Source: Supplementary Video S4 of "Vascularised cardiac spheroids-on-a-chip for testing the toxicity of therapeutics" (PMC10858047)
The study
The authors make spheroids from human iPSC-derived cardiomyocytes, primary human cardiac endothelial cells and cardiac fibroblasts (4:2:1, 3800 cells per spheroid). They embed them in microfluidic chips with a fibrin gel in which endothelial cells (HUVECs, with or without pericytes) form a vessel network, and use them for drug safety testing.

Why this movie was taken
It belongs to a set comparing spheroid activity between culture conditions (suspension, fibrin gel, chip). Here the spheroid is in a chip after "late" implantation: it was added in extra fibrin gel to the central well 4 days after the vascular cells. The network is probably HUVECs only; the caption does not say, nor does it give the day of filming. No drug is mentioned. Single-panel bright-field view, 10X objective, no fluorescent marker; the green tint is not described as a label. The methods state recording at 60 frames per second; no clock or scale bar is printed in the frames shown.

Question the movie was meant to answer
Does the spheroid show contractile activity in this condition, and if so, where in the field, how often and how regularly?

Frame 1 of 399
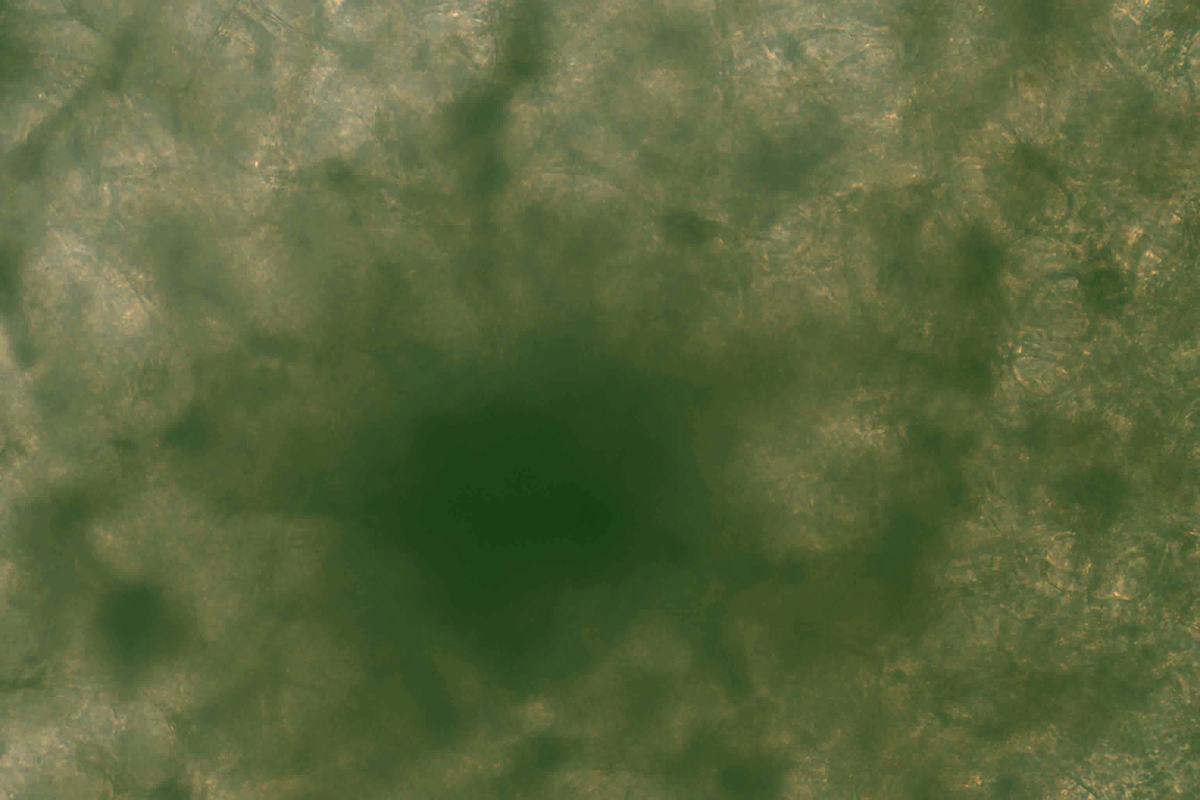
The cardiac spheroid sits in fibrin as a thick mass, dense enough to block most of the transmitted light, so it is probably the dark, soft-edged body near the centre of the field. Around it, fine fibrous texture and darker, out-of-focus strands and clumps fill the gel; the strands are plausibly endothelial cords or vessels laid down during the four-day head start, though without a marker I cannot separate them from fibroblasts or cells migrating out of the spheroid.

In iPSC-derived cardiomyocytes generally, immature cells depolarise spontaneously, calcium enters and triggers further release from the sarcoplasmic reticulum, and the sarcomeres shorten. Gap junctions spread the excitation so that coupled cells beat together, while endothelial cells and fibroblasts supply paracrine signals and matrix. Fibrin adds a mechanical load: it resists shortening, but where cells grip the fibres it should also carry the pull outward, so beating might show as rhythmic tugging of the surrounding gel even if the opaque core hides its own motion.

The movie asks whether this late-implanted tissue still beats, where and how regularly. For now only its architecture is visible: a compact core with no sharp boundary against its cell-laden surroundings. One still cannot distinguish contraction, relaxation or quiescence.

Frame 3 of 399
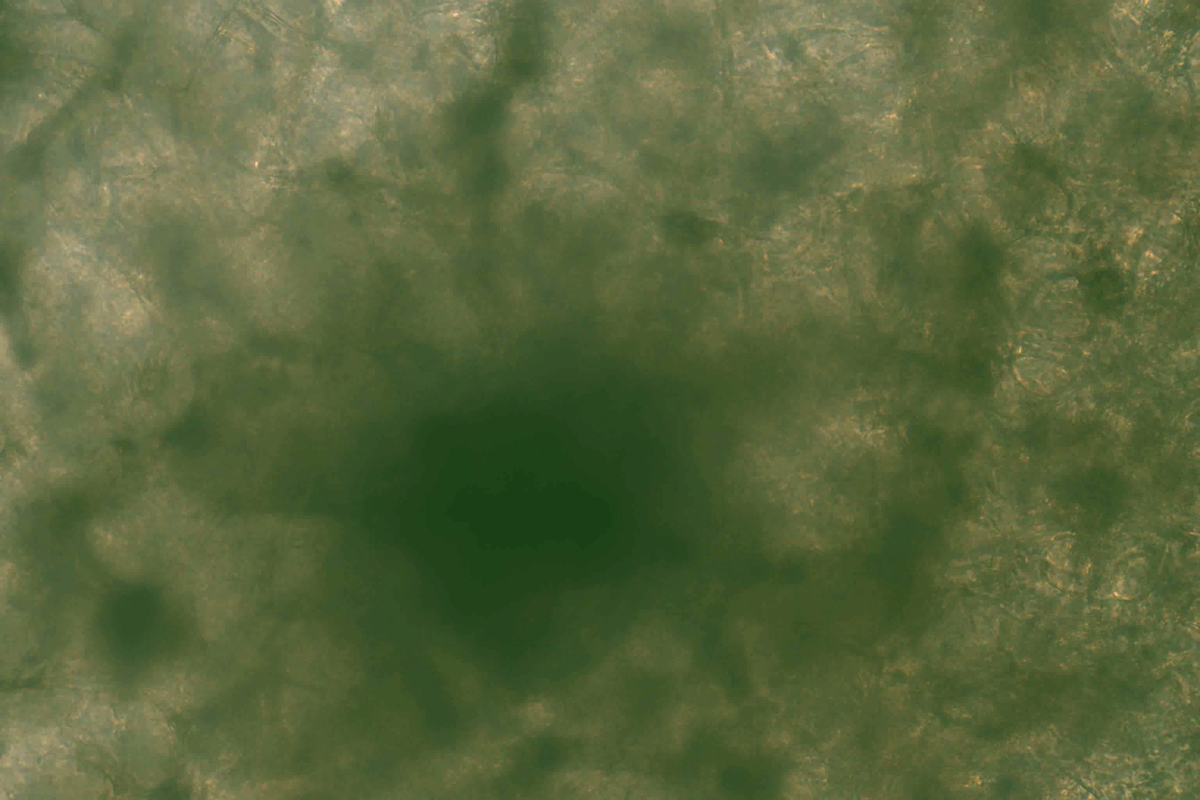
The spheroid and the surrounding gel show no displacement over this interval, so no contraction is visible yet. The dense core keeps its outline, and the fibres and cell clumps around it hold their positions, with no coordinated pull toward or away from the spheroid. The slight change in the darkest part of the core is compression-level and is not evidence of shortening.

If these frames follow the stated 60 per second, only about 33 ms has passed. In iPSC-derived cardiomyocytes generally, a twitch takes hundreds of milliseconds to rise and relax, and the pause between beats often lasts a second or more. This stillness therefore fits cells resting between beats, with calcium low and sarcomeres relaxed, as well as it fits a silent tissue, or weak shortening that the fibrin or the opaque core hides. It argues only against a strong, fast upstroke at this moment.

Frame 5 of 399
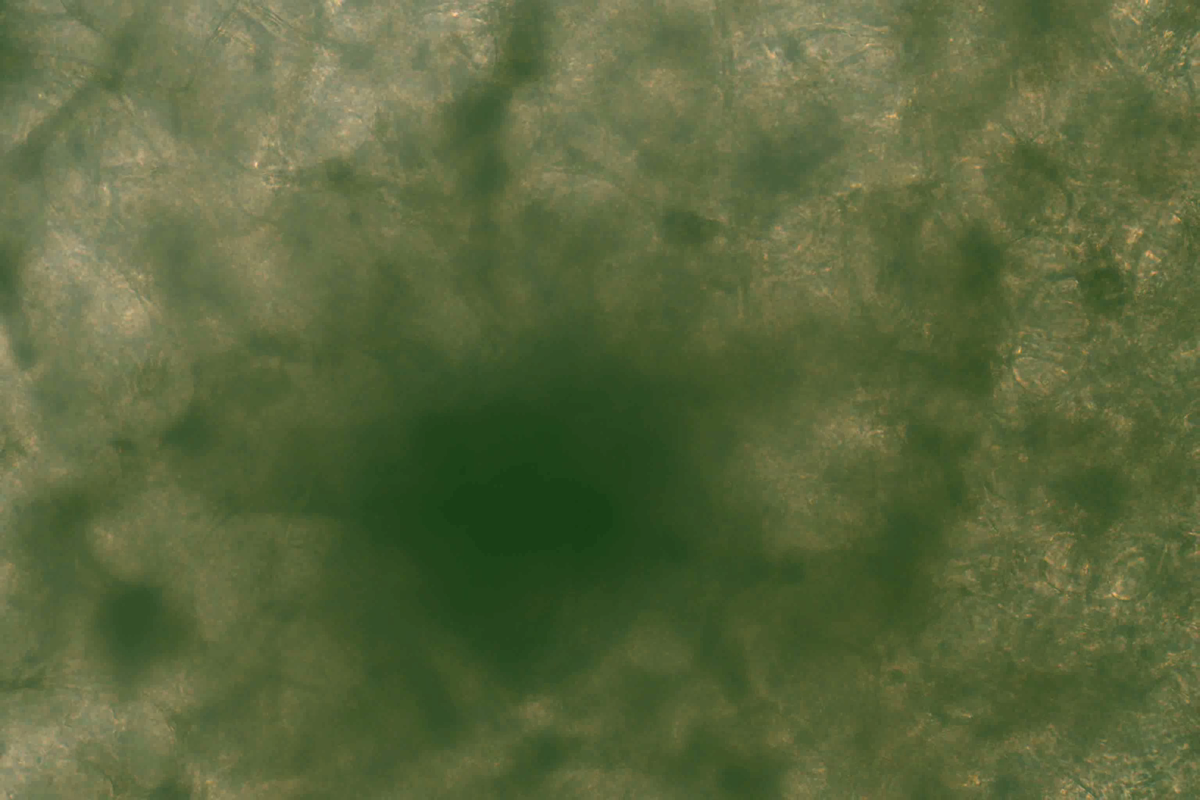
The spheroid contracts. Between frames 3 and 4 the fibres and rounded outlines in its best-focused, fibre-rich flank jump together toward the core by about 1.2 pixels, and in frame 5 they are still held there. The pull is small by eye but coherent over that whole flank, while the gel on the opposite side hardly moves. The dense core darkens by about 1% at the same moment, as a tissue would if it shortened in the plane and thickened along the light path, although a slight shift in focus could do the same. Cardiomyocytes have therefore probably fired together, and the fibrin that grips them has carried their force outward.

The upstroke takes no more than one or two frames. At the stated 60 per second that would be under about 35 ms, whereas single iPSC-cardiomyocytes took 164–451 ms to contract (PMC3984432). The file's frames are therefore probably spaced more widely than 1/60 s. One beat gives no rate yet.

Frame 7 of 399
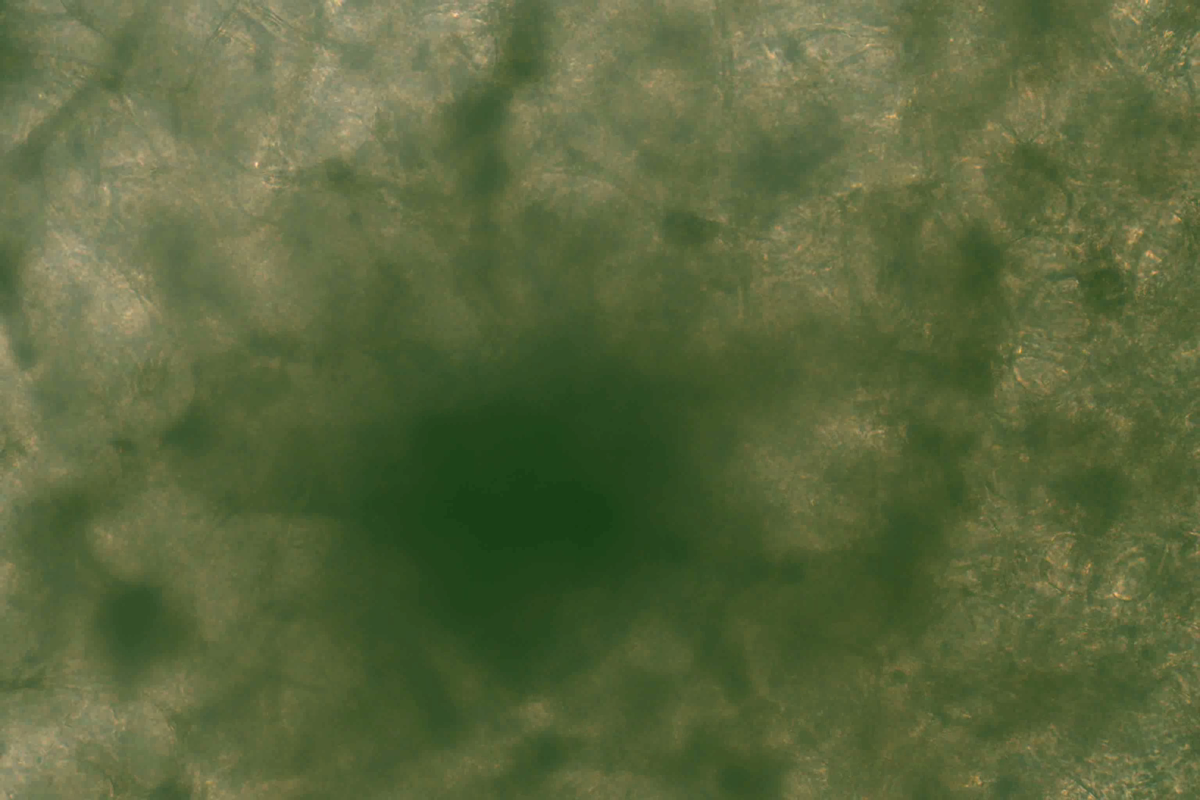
The cardiomyocytes relax. The fibres in the best-focused flank, still pulled toward the core at frame 5, fall back to about a third of that displacement in frame 6 and are almost at their resting positions by frame 7. The core regains its former brightness over the same frames. In cardiac muscle generally, calcium returns to the sarcoplasmic reticulum, cross-bridges detach, and the stretched matrix recoils. The near-complete return here shows that the fibrin behaves elastically under this load and keeps little strain.

The whole twitch, from first pull to recoil, lasts about four frames. At the stated 60 per second that is about 67 ms, too short beside the several hundred milliseconds that contraction plus relaxation take in single iPSC-cardiomyocytes (PMC3984432), so the frame interval is again probably longer than stated. This is one complete contraction and relaxation; whether it repeats regularly is still open.

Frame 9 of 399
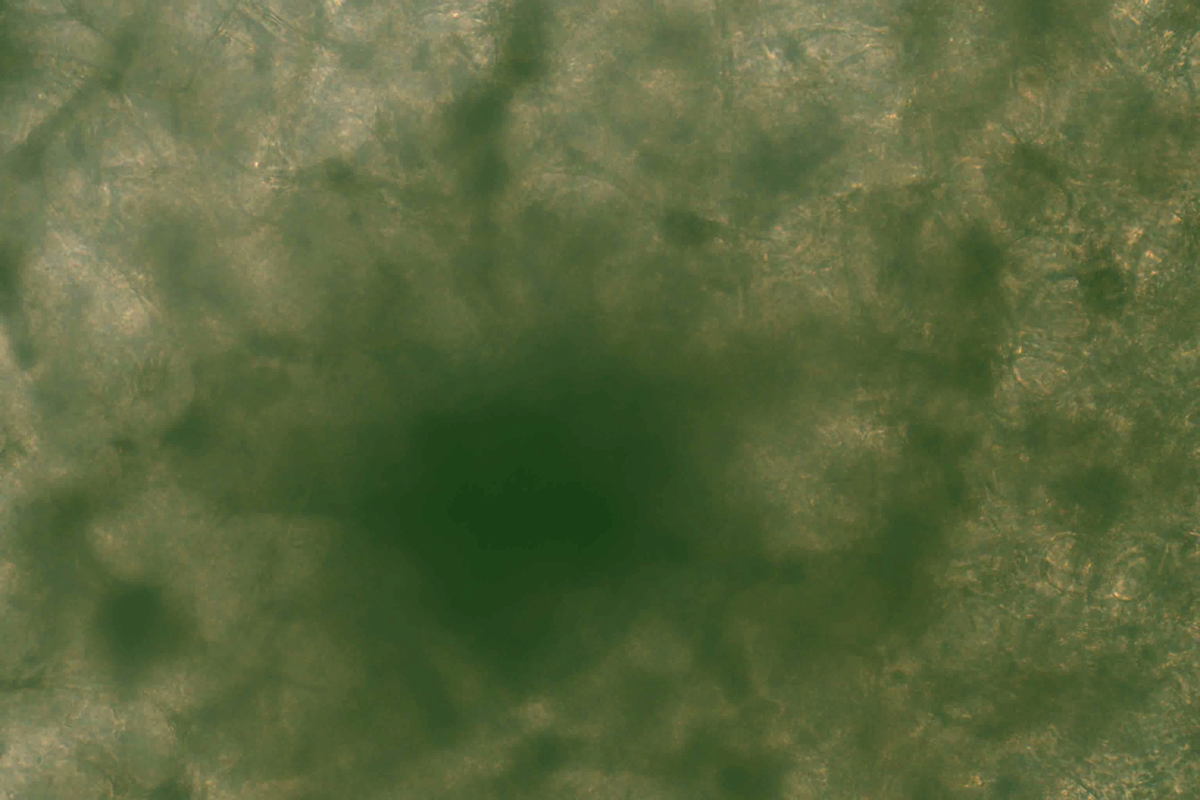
The spheroid is now in its pause after the first beat. The fibres and rounded outlines in the best-focused flank have settled back where they were before the twitch, to within about a tenth of a pixel, and the core keeps its resting brightness. No new pull reaches the matrix in this interval. Those sharp fibres are a better strain gauge than the blurred core: they showed the earlier contraction clearly, so their stillness now is a real rest and not a failure to detect force.

In spontaneously active iPSC-cardiomyocytes generally, this is the phase of slow depolarisation, with calcium low and sarcomeres long, that leads to the next action potential. The return to the same positions also means that one beat did not measurably compact the fibrin. A single cycle still sets no rate.

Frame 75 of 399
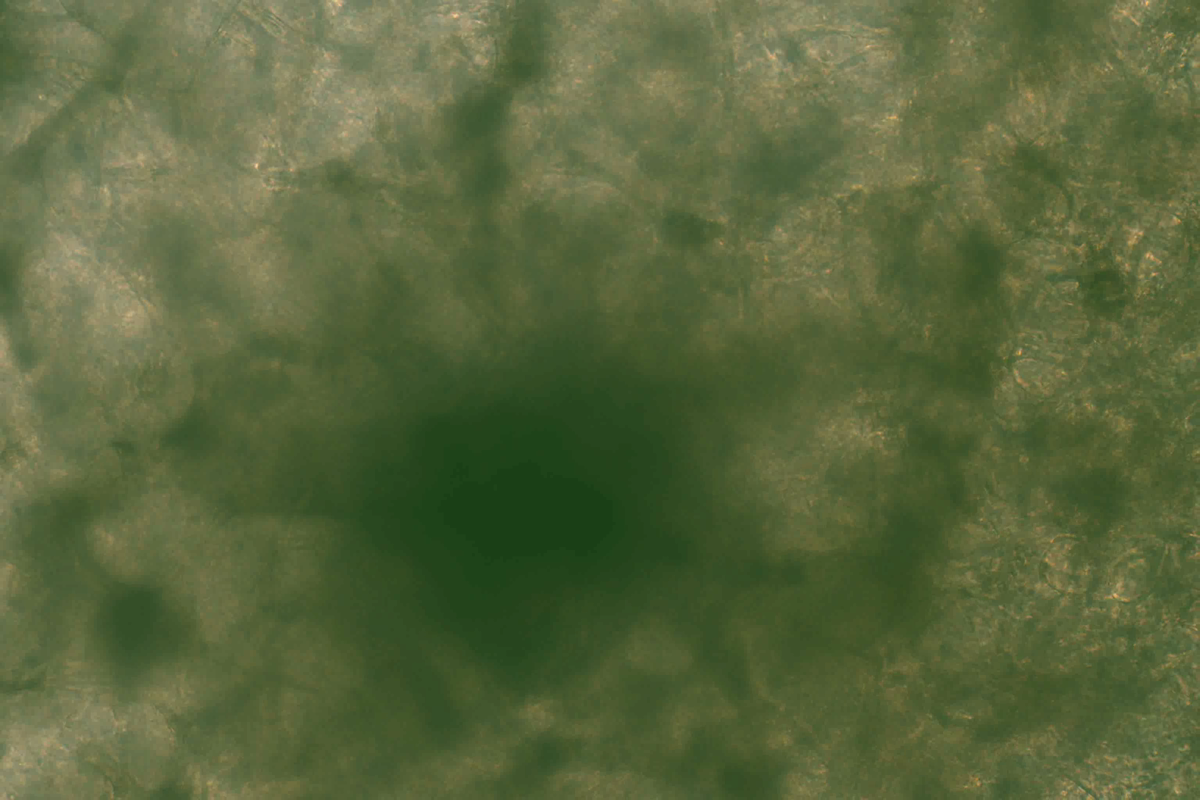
The spheroid beats rhythmically, with nine contractions in these 66 frames, one about every 7.9 frames. Each time the fibre-rich flank is drawn toward the core by about 1.2 pixels and recoils, and the core darkens briefly in step. The gel below the core is pulled toward it as well, about half as far, while the opposite flank hardly moves. The cardiomyocytes thus act as a coupled unit, their force reaching the fibrin unevenly. The tissue is now just past the peak of the ninth beat, so its fibres are still held inward.

No beat is skipped. At the stated 60 per second the rhythm would exceed 400 per minute, far above the 0.33–1.26 Hz of spontaneous human iPSC-cardiomyocyte spheroids (PMC12900431). The movement is directed and localised, so the likelier error is the frame rate: the frames are probably spaced well beyond 1/60 s.

The whole view, spheroid included, also slides by about one pixel, which is probably stage drift.

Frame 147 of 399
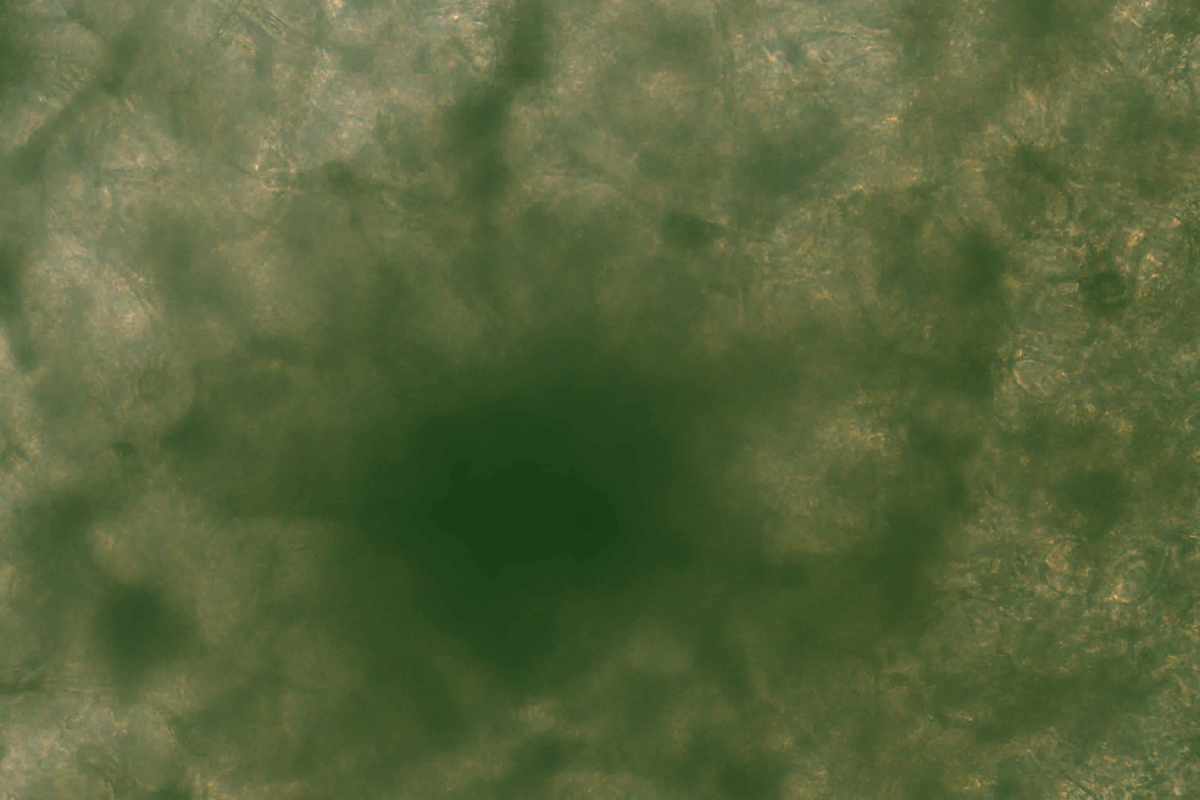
The spheroid keeps beating at a steady pace. It contracts nine more times, about every 8.1 frames, and each beat pulls the fibre-rich flank inward by much the same distance, about 1.2–1.4 pixels. The regular spacing and constant pull suggest that one pacemaker region captures the coupled cardiomyocytes each time. Competing foci or failed conduction would more likely give missed, doubled or variable beats, and none appear. All parts of the gel that move do so within about one frame of each other, so no spread of excitation across the tissue can be resolved.

Between beats the fibres recoil fully, apart from the slow slide of the whole view. The spheroid therefore builds no lasting tension, and the fibrin behaves as an elastic load. The present frame falls just after a peak, with the flank still drawn in. The beat count is secure, but the rate per minute is not, because the true frame interval is uncertain.

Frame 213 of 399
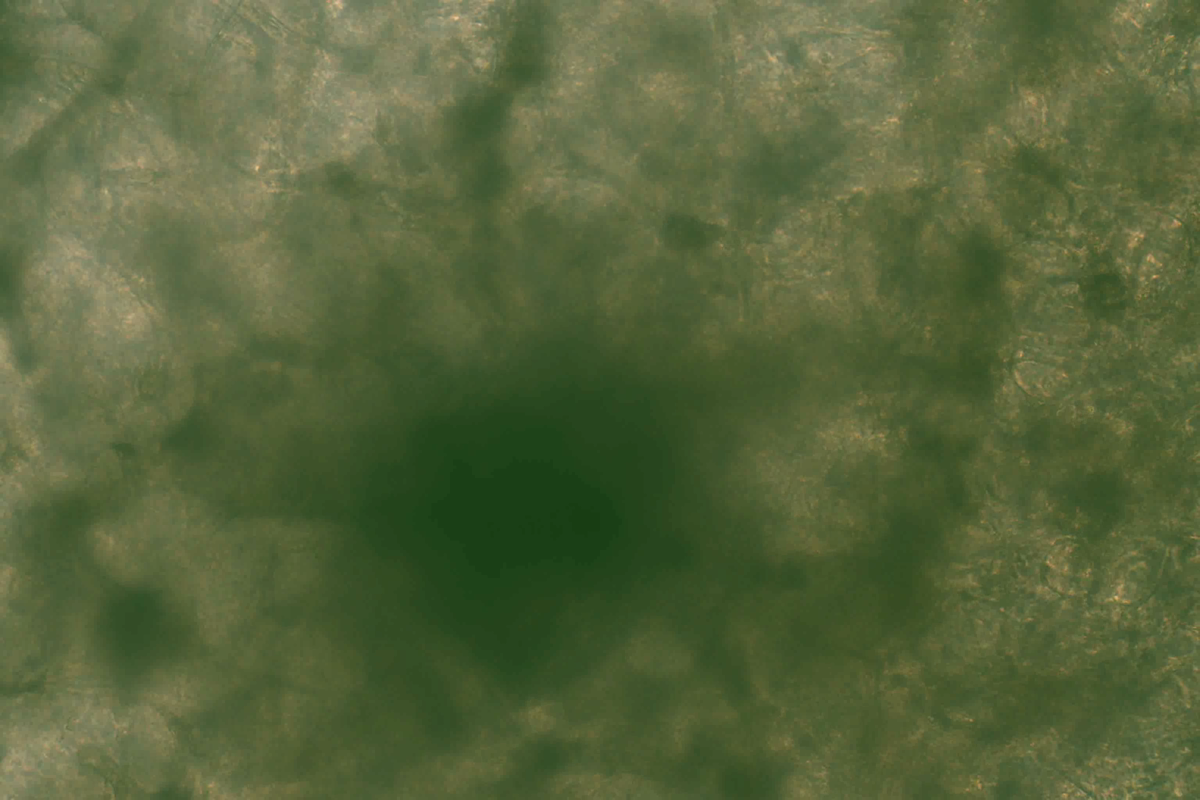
The spheroid contracts eight more times, about every 8.2 frames, with no skipped beat. In most beats the fibre-rich flank is pulled inward by about 1.2–1.4 pixels; one beat in the middle of the interval looks weaker, at about 1.0, but the next are back to full size. That dip may be only sampling, since a peak lasting one or two frames can fall between them, so it is not good evidence of alternating force.

The core darkens with every beat and recovers in the pause, in step with the pull on the gel. This ties the movement to the spheroid itself, because a jolt of the stage would move the opposite flank equally, and that flank stays almost still. The fibres return fully between beats, so the matrix gains no lasting compaction. The tissue is now early in relaxation, with about two thirds of its pull remaining.

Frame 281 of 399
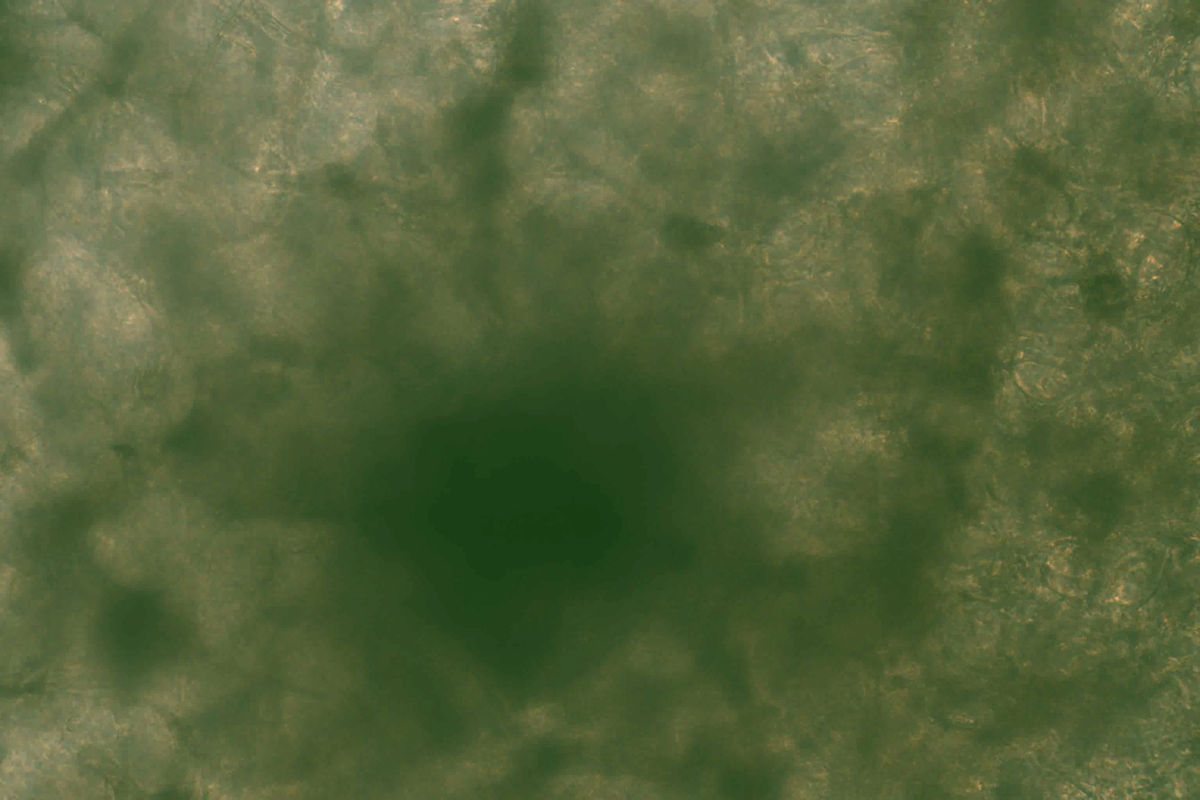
The cardiomyocytes go on beating together, with eight contractions in this interval. The cycle is now about 8.5 frames, slightly longer than the 7.9 seen early on, while the pull on the fibre-rich flank stays at about 1.2–1.4 pixels. The rhythm is thus slowing a little without losing strength or regularity. Cooling outside the incubator, or ordinary drift of the pacemaker cells' slow depolarisation, are possible reasons. A small change in capture speed is another, and the movie cannot separate them.

The flank recoils completely after each twitch, and the core's darkening follows the same cycle. The thick strand running toward the core shifts slightly along its length with each beat, by about a third of a pixel and away from the core. The tissue therefore seems not to draw everything evenly inward: it pulls one flank strongly and may push or tilt toward its other sides. The present frame is just past a peak.

